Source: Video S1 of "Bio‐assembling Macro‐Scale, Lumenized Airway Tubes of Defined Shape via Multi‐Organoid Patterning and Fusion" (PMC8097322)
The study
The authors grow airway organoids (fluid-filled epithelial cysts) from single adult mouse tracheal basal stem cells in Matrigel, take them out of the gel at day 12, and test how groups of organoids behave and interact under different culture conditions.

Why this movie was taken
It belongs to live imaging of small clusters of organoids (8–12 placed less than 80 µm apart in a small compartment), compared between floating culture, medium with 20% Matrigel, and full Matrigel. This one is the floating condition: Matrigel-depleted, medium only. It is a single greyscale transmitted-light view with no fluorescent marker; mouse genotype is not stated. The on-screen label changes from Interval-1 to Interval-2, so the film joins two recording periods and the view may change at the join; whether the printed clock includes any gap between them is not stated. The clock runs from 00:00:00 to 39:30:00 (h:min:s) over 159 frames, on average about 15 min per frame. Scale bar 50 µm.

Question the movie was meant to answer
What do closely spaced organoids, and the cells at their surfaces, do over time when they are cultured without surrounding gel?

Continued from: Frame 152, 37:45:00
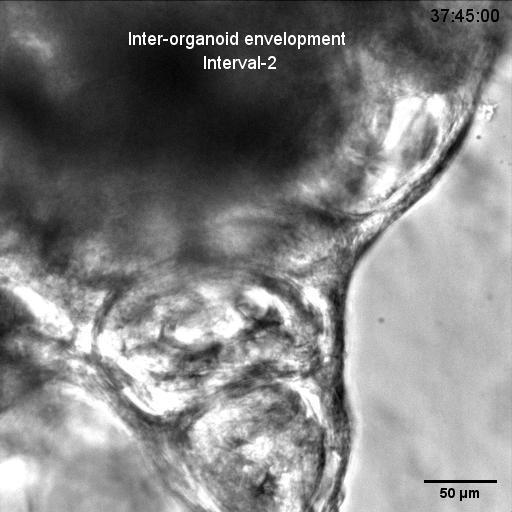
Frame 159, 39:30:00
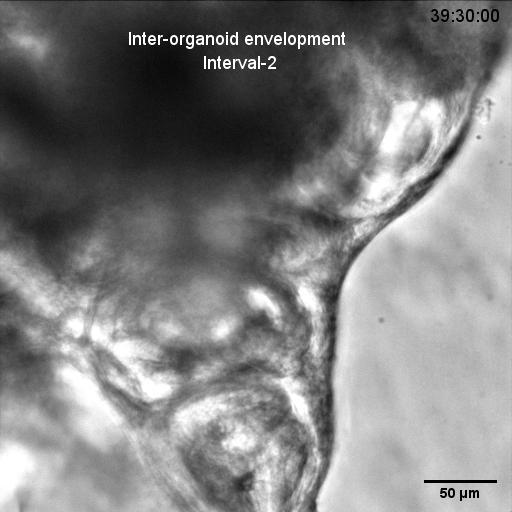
The cover keeps cinching the cluster inward and now holds the fourth cyst between tissue on both sides. The cyst moves gradually, about 12 µm further under the cluster. Its covered flank draws in by roughly 8 µm beside the third cyst and 15–18 µm lower down, while the neck shifts only about 5 µm. The outer edge therefore no longer runs vertically but curves in around the cyst, as an adherent contracting sheet would make it, although cyst rotation could contribute. The thin outer layer and the pale cleft beneath it persist to the limit of view, and a striated band borders the cyst's other side, so wrapping from two sides is likely. Its closure cannot be seen.

The third cyst's lumen blurs as it leaves focus, so its fading contours do not show collapse. A boundary with the fourth still persists. By the end, the film supports organoids gathering under shared surface tissue without visible lumen fusion, probably through spreading and contraction, though unlabelled cells leave the mechanism unproven.

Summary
Airway organoids are sealed epithelial cysts whose basal cells normally grip matrix on their outer face. Without gel, the surface cells here treated neighbouring organoids as their substrate. At 00:00 a small cyst already touched a larger organoid; by 04:15 one smooth edge spanned both. A third cyst slid in, mostly between 07:00 and 13:30, and reached the pair. By 19:00 a tissue front from the larger organoid had closed the notch onto it. The front paused around 20:45, then advanced along the flank by 22:45 and 24:30. It reached a fourth cyst by 27:00, when the first small cyst could no longer be made out, consolidated into one band by 29:45, and advanced again over the fourth cyst by 35:30. From then to 39:30 the cover mainly tightened, drawing the cysts inward. Spreading cells pulling on firm adhesions, with actomyosin contraction behind them, would explain this alternation, but the film cannot show the molecules. Any gap at Interval-2 (21:00) makes later timing uncertain.

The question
The movie answers partly. Closely spaced floating organoids gathered, stayed attached and came to share a continuous surface layer, while I saw no lumens fuse. The approach is clear when 00:00, 11:45 and 20:45 are compared; spreading is best seen from 17:45 to 24:30 and from 33:00 to 35:30, where a pale cleft separates cover from cyst. The frames at 29:45 and 39:30 show the shared edge drawn inward. Several things stay unresolved: single cells cannot be followed, drift and rotation add to the movement, closure of the wrap lies outside the view, and one focal plane could miss a lumen connection. In other airway organoids, two weeks of suspension without matrix turned the apical side outward (PMC10220522), so the outer face cannot simply be assumed to stay basal. This clip alone cannot show that gel removal causes the behaviour.

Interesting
First, thin films or strands came before tissue bridges. One linked the front to the third cyst's flank by 18:30 and was drawn in by 20:45; one ran toward the fourth cyst by 25:00; a faint one on the opposite side became a tissue band by 28:45. They could be tethers along which cells pull and spread, but the third cyst approached in bursts (07:00–13:30) before any link was visible, so drift or hidden tethers remain possible. Confidence is moderate for the sequence, low for the cause. Membrane and laminin labels in volumetric imaging, then laser cutting of a strand, would test this.

Second, the front alternated between advance and holding or tightening (pause at 20:45, advance by 22:45, steady tightening from 35:30 to 37:15). This could reflect cycles of protrusion and contraction. I am moderately sure of the pattern, less of its cause. In chick intestinal organoids in gel, a ROCK inhibitor prevented fusion without fully stopping migration (PMC6514079). Actin and myosin reporters, with blebbistatin or Rac inhibition, would separate the two here.

Third, the third and fourth cysts kept distinct boundaries despite hours of compression, and a pale cleft lay under the cover (33:00–39:30). Basal surfaces or remaining basement membrane may block epithelial fusion, leaving patchy adhesion. Confidence is moderate. Laminin and ZO-1 staining, lumen dye injection, and mixing differently labelled organoids would test this and show which organoid supplies the cover.

